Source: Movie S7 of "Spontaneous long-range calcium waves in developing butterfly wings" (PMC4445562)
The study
The authors expose the hindwing of living pupae of the blue pansy butterfly, Junonia orithya, soon after pupation, load it with a calcium dye and film the wing epithelium, to ask whether calcium signals could take part in scale and colour pattern development.

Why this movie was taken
Physical damage was already known to induce small extra eyespots in this species, so an otherwise intact hindwing was pierced with an insect pin in a background area of the basal region. The dye is Fluo-4 or Fluo-8 (which one is not stated for this movie), brighter when intracellular calcium rises. Single panel, confocal, in pseudocolour: dark blue is low signal, red is high (bar at right, no numbers). The printed clock runs from 0:00:00 to 0:29:50; the methods give one image every 10 s, but the file has about 109 frames, so the frame spacing is unsure. The delay between damage and time zero is not stated. Scale bar 300 µm. The damaged site is not labelled in the frames.

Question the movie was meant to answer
How does the calcium signal behave over time around a damaged site and in the surrounding wing tissue?

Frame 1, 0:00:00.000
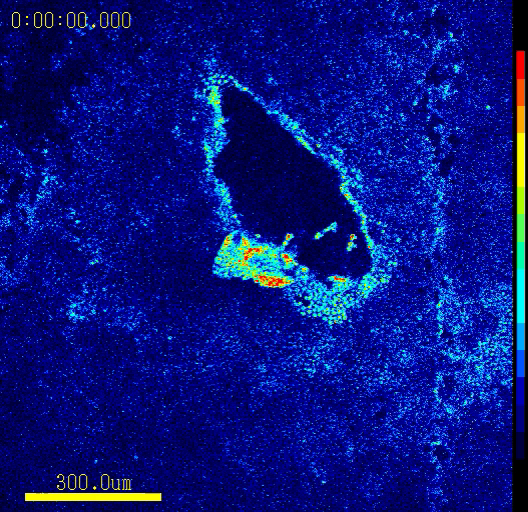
The pupal hindwing soon after pupation is a living epithelium, two cell sheets enclosing a haemolymph space with veins and tracheae, whose cells will become scales and the cells between them. Resting cells hold cytosolic calcium low by pumping it out or into the ER. A tear lets extracellular calcium flood into broken cells, and in other epithelia, such as the fly wing disc and pupal notum, the signal then passes to intact neighbours through gap junctions or released ligands. The experiment asks whether a pin wound, which can induce an ectopic eyespot here, sets off such signalling and how far it travels.

The unlabelled, cell-free gap, about half a millimetre long, is most likely the wound, and its margin has already responded: Fluo dye signal is raised in a rim only a few cells deep. It is strongest along one end, where a broader patch of distinct small cells borders the gap and some clusters reach the top of the scale, probably crushed or folded tissue. Piled-up cells or extra dye entering damaged membranes could also brighten this patch. Most surrounding epithelium stays low, with faint patchy elevation, including along a line that is probably a vein. Because the delay after piercing is unknown, any initial wave may already have passed.

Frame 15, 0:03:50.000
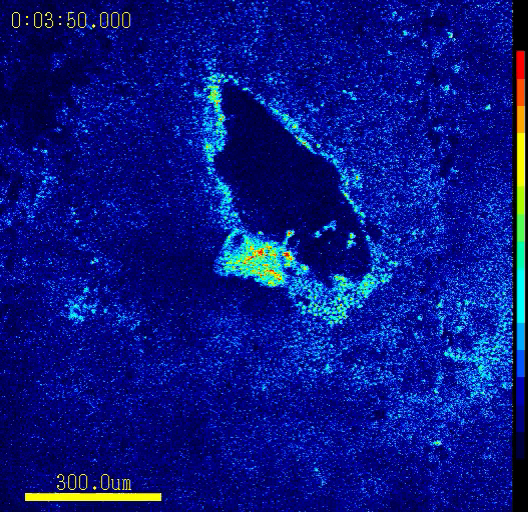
The wound's surroundings are still gaining calcium signal, so the response is not confined to the torn edge. Along the flank of the gap that faces away from the probable vein, the raised band grows brighter and broader throughout these four minutes. Beyond the narrow tip a diffuse rise reaches cells nearest the wound first and cells about 90 µm farther out some two minutes later, under 1 µm/s. In fly wing discs, stress-induced calcium waves travel at about this speed and use ER release and gap junctions (PMC4980486), so relay between cells is plausible here. Patches elsewhere brighten too without one clear origin, and a small focus shift early on could contribute.

Within the damaged patch, the hottest clusters gradually shrink while the cells between them brighten, so the signal evens out. Calcium or dye may be redistributing there, or dying cells may be leaking dye while their neighbours load. Signal along the probable vein fades as a short row of cells beside it becomes distinct. The gap keeps its outline, so the epithelium has not yet begun measurable closure.

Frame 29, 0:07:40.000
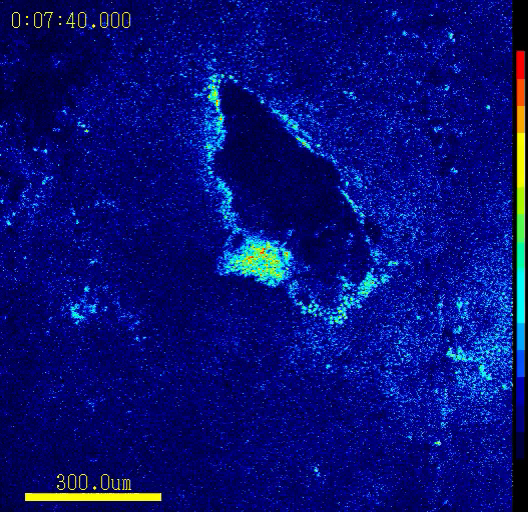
The epithelium's response passes its high point and then contracts. The flank of the gap facing away from the probable vein stays brightest until about 0:05:30, with a further brief gain around 0:05:00 in cells some 50 µm behind the rim, before it dims. Tissue beyond the vein keeps rising until about the same time, whereas cells beyond the rounded end have been fading since the start of this interval. Recovery is therefore not simultaneous. Many cells are probably pumping calcium back out or into the ER, though dye loss may add to the decline.

At the rounded end, cells next to the gap lose signal first, leaving a curved row of bright cells behind them. Those fading cells may have ruptured and lost their dye, so their darkening need not mean recovery, and the apparently larger gap need not mean that the wound is widening. Fragments inside the gap fade too, while the compact damaged patch stays high and its hottest spots continue to shrink.

The different timing means uniform bleaching cannot explain the pattern alone; a slow focus drift could explain part of it.

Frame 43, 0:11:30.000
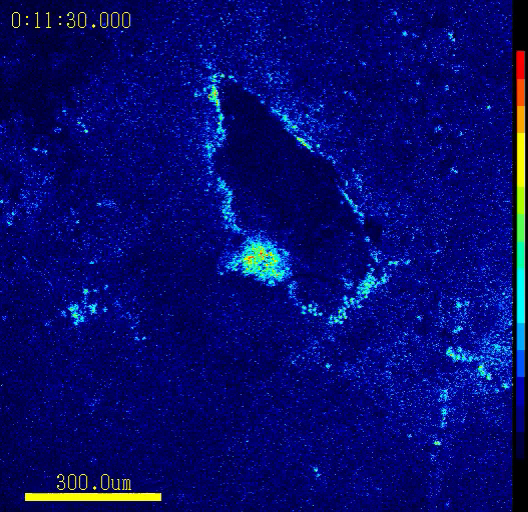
The low calcium elevation beyond the wound keeps subsiding, and it now fades strongly in the epithelium beside the probable vein too. Diffuse signal between the gap and the vein declines steadily, lasting longest on the far side. This fits cells slowly restoring resting calcium, although dye loss could produce a similar retreat.

The wound margin is not only recovering, however. From about 0:10:10 a patch beside the narrow tip brightens, and within a minute the rise occupies a band several cells deep along the vein-facing flank, while tissue just beyond it keeps dimming. Such a local rise against a falling background suggests fresh calcium release or entry in cells near the edge, perhaps passed to neighbours over a short distance.

Small cell clusters near the vein and away from the gap hold their signal as neighbours dim; these cells may clear calcium poorly or contain more dye.

The rim is now patchier at the rounded end. The damaged patch loses signal mainly from its outskirts while its core stays high, probably because the most injured cells cannot restore low calcium. The gap shows no clear closure.

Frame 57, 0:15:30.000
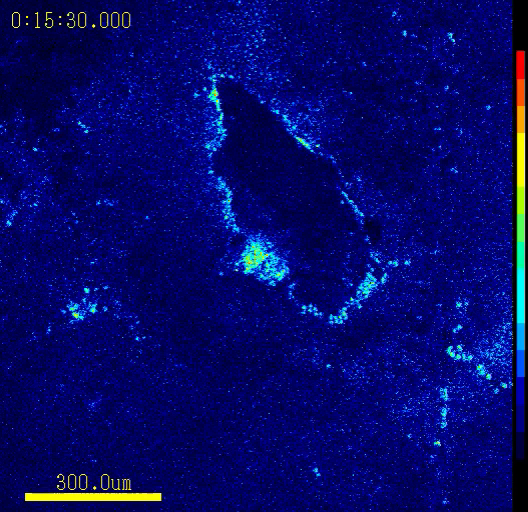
The epithelium on the flank facing away from the probable vein fires a new calcium transient. Its dye signal climbs from about 0:11:30 to a peak near 0:12:30, roughly seven minutes after its previous high, partly fills a thin stretch of the rim and fades over the next three minutes. The rise weakens with distance: it is plain to about 80 µm and only a trace at 180 µm, where it arrives about a minute later, so it spreads at 2 to 3 µm/s. Renewed ER release, or a pulse of calcium or ligand from the leaky edge, passed on to neighbours and dying out, would produce this. A second, smaller rise begins beyond the narrow tip around 0:15:00 and moves away from the wound.

The core of the damaged patch meanwhile loses its last near-maximal spots and breaks into a smaller, uneven cluster. Its cells may be pumping calcium out at last, or dying cells may be leaking dye.

Elsewhere the slow decline continues, while cell rows near the vein and a small cluster on the other side of the wound stay bright in fixed positions. The gap keeps its outline, so closure remains undetectable.

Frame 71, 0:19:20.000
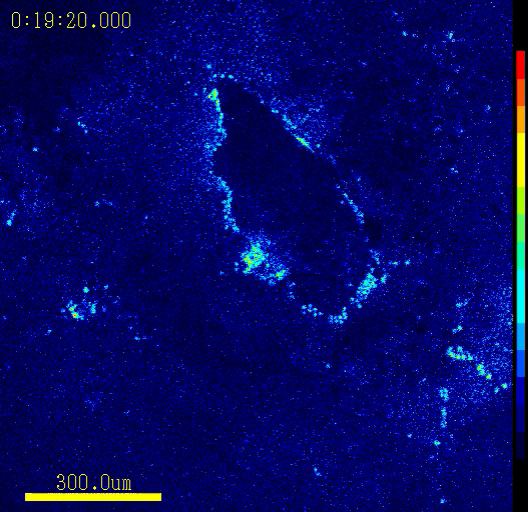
The wound-edge epithelium repeats its local calcium transients over a fading background. The rise beyond the narrow tip passes outward and is over within a minute or so, leaving that band dimmer. Around 0:18:10 a small group of cells on the flank facing away from the probable vein brightens, and by 0:19:00 the vein-facing flank joins. By 0:19:20 the signal on the first flank has spread to a broad patch, with cells about 110 µm from the rim just rising. This comes close to seven minutes after that flank's previous pulse. Calcium oscillations every five to seven minutes are known at wounds in this butterfly's pupal wing (PMC11856899), so recurrent release and short-range relay are likely, although the dye alone cannot show the source.

Beyond the bright cell row near the vein, two bands of epithelium brighten on either side of a dimming strip. Undamaged pupal wings also make spontaneous waves, so this need not come from the wound.

The damaged patch keeps losing signal, chiefly nearest the gap's rounded end, through dye loss or calcium clearance. The rim persists and the gap keeps its outline.

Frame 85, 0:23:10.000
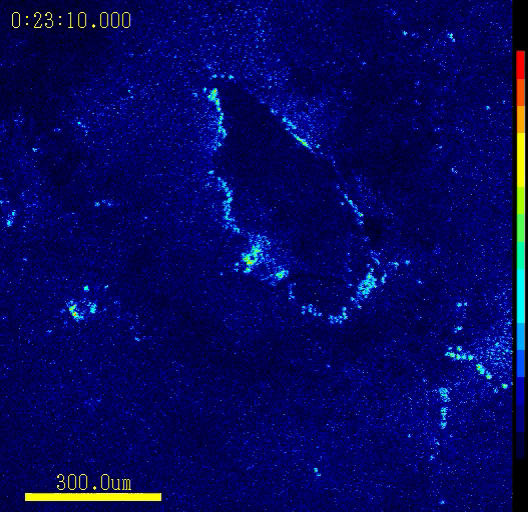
The calcium pulse runs outward and then dies away. On the flank facing away from the probable vein it goes on recruiting cells for the first half minute, reaching about 150 µm from the rim by 0:19:40 to 0:19:50 with only a weak trace beyond. Those cells then lose their diffuse dye signal and the adjoining rim thins to a break, while the vein-facing flank dims less and keeps a faint glow. A pulse that weakens with distance and ends within minutes fits a decaying relay between neighbours followed by calcium clearance, better than a lasting leak.

Near the probable vein, the two brightening bands close in on the strip between them. That strip, a wedge of epithelium beyond the bright cell row, rises and peaks around 0:22:00, then begins to shrink. This looks like activity converging from both sides, and it may be spontaneous because no path from the wound is visible. The row itself stays high, so its cells are probably handling calcium, or retaining dye, differently from their neighbours.

The damaged patch keeps thinning around a small bright core. The rest of the rim persists, and the gap shows no clear closure.

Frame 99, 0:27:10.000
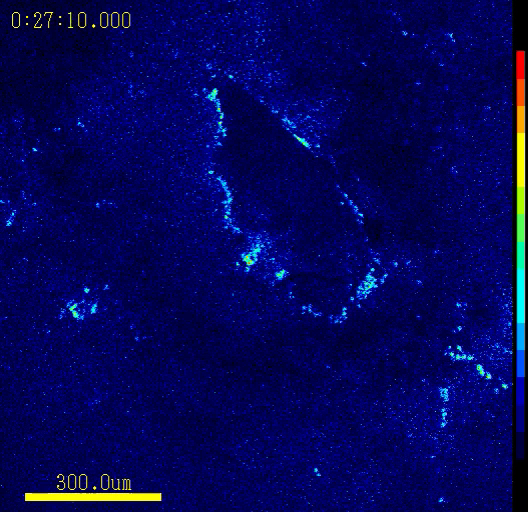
The epithelium passes through a quiet interval. Near the probable vein, the wedge of cells beyond the bright row comes down from its recent peak: it dims and narrows until about 0:26:20 and then levels off with only faint speckle, while the row itself holds its place and most of its signal. This is the falling phase of a transient, and fits cells pumping calcium out or back into the ER. With diffuse signal now low almost everywhere, slow dye export or bleaching is harder to exclude as a contributor, although neither alone easily explains why adjacent cells differ so much.

The glow on both flanks of the narrower half of the gap weakens too, and the rim around the rounded end becomes slightly sparser. For nearly all of these four minutes no new pulse leaves the wound edge, unlike earlier intervals, so the edge cells may be refilling their stores or losing their drive. The small core of the damaged patch persists, probably because those cells have poor calcium control or retain more dye. The gap's unchanged outline shows no detectable closure.

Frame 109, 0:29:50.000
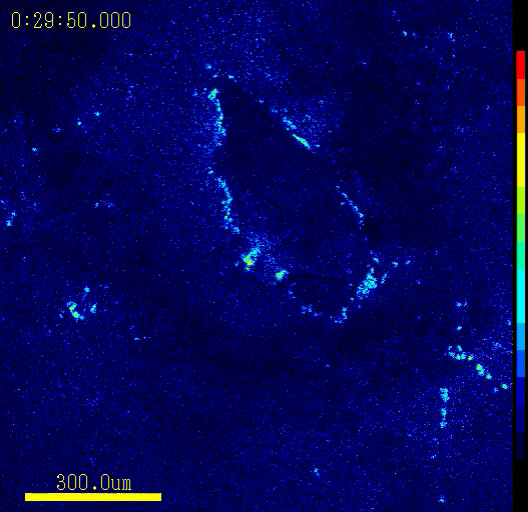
The epithelium beside the wound signals again: on the flank facing away from the probable vein, calcium rises in a band several cells deep behind the rim, about eight and a half minutes after its last pulse. The dye signal builds over about a minute, partly fills the break in the rim, is strongest from about 0:28:10 to 0:28:50 and then begins to fall. It is clear to about 50 µm from the edge and undetectable beyond about 80 µm, so it reaches less far than the two pulses before it. A patch beyond the narrow tip and, more weakly, the vein-facing flank rise at nearly the same time.

Bleaching or lost dye cannot produce a rise, and the wound outline and bright clusters do not shift, which makes a focus change unlikely. Edge cells may be releasing calcium from the ER in repeated bouts, or a leaky margin may be intermittently feeding calcium or a ligand to neighbours.

Near the probable vein, diffuse signal has stopped falling and the cell rows persist. After half an hour the gap shows no detectable closure, and any wave before time zero remains unseen.

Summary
The pupal wing epithelium normally keeps cytosolic calcium low, but injury can let calcium enter torn cells and signal to intact neighbours. At 0:00:00 cells around the gap, most likely the wound, already hold a raised dye signal in a rim a few cells deep, highest in a damaged patch at one end. Surrounding signal still rises for three to five minutes, then fades slowly, and the damaged patch dwindles to small bright cores. By 0:07:40 cells beside the rounded end have lost signal, leaving a curved bright row behind them. Over this decline the narrower half keeps firing local transients: on the flank away from the probable vein, highs occur near 0:05:00, 0:12:30, 0:19:40 and 0:28:30. The middle two spread outward at a few µm/s, weakening over 100 to 200 µm. Near the vein, bands converge on a wedge of cells that peaks around 0:22:00. Calcium clearance may explain some of the decline, but this paper's undamaged basal wing dims similarly, so dye loss or bleaching probably contributes. The rim persists in part, and the gap does not measurably close.

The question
The movie answers this partly. Around the gap, the calcium signal is sustained for at least 30 minutes but weakens and becomes patchy (compare 0:00:00, 0:15:30 and 0:29:50). Superimposed on it are recurrent transients, seven to nine minutes apart on one flank, that reach only part of the surrounding tissue. This agrees with later work on wounds in the same species, where oscillations had intervals of five to seven minutes and a limited range (PMC11856899). No ring expanding around the whole wound is seen. Because there is no pre-injury frame, the delay is unknown and the site is unlabelled, the movie cannot show the onset, exclude an earlier wave or prove that distant signals, such as those near the vein, came from the wound; undamaged wings make spontaneous waves too. Without a calcium-insensitive reference, intensity changes cannot be equated firmly with calcium changes.

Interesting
1. Cells behind the rim on one flank brighten and dim repeatedly, and the last pulse reaches less far than the two before it. This could be repeated ER release or intermittent calcium leak through the margin. I am confident of the pulses, less of their cause. Film faster with a ratiometric indicator and z-stacks, then block ER release or gap junctions.

2. A small cluster away from the gap becomes more distinct and gains bright spots by 0:15:30, while a row near the probable vein emerges in the first minutes and persists as neighbours dim. These may be stressed cells, a distinct cell type or cells retaining dye. Their persistence is clear; their identity is unknown. Compare unwounded wings and stain for cell death and vein or tracheal markers.

3. Cells at the rounded end lose signal by 0:07:40, yet the row behind stays bright. Delayed rupture could shift the functional wound edge. I am unsure, since focus could contribute. Combine a membrane label with a dye that enters only ruptured cells.

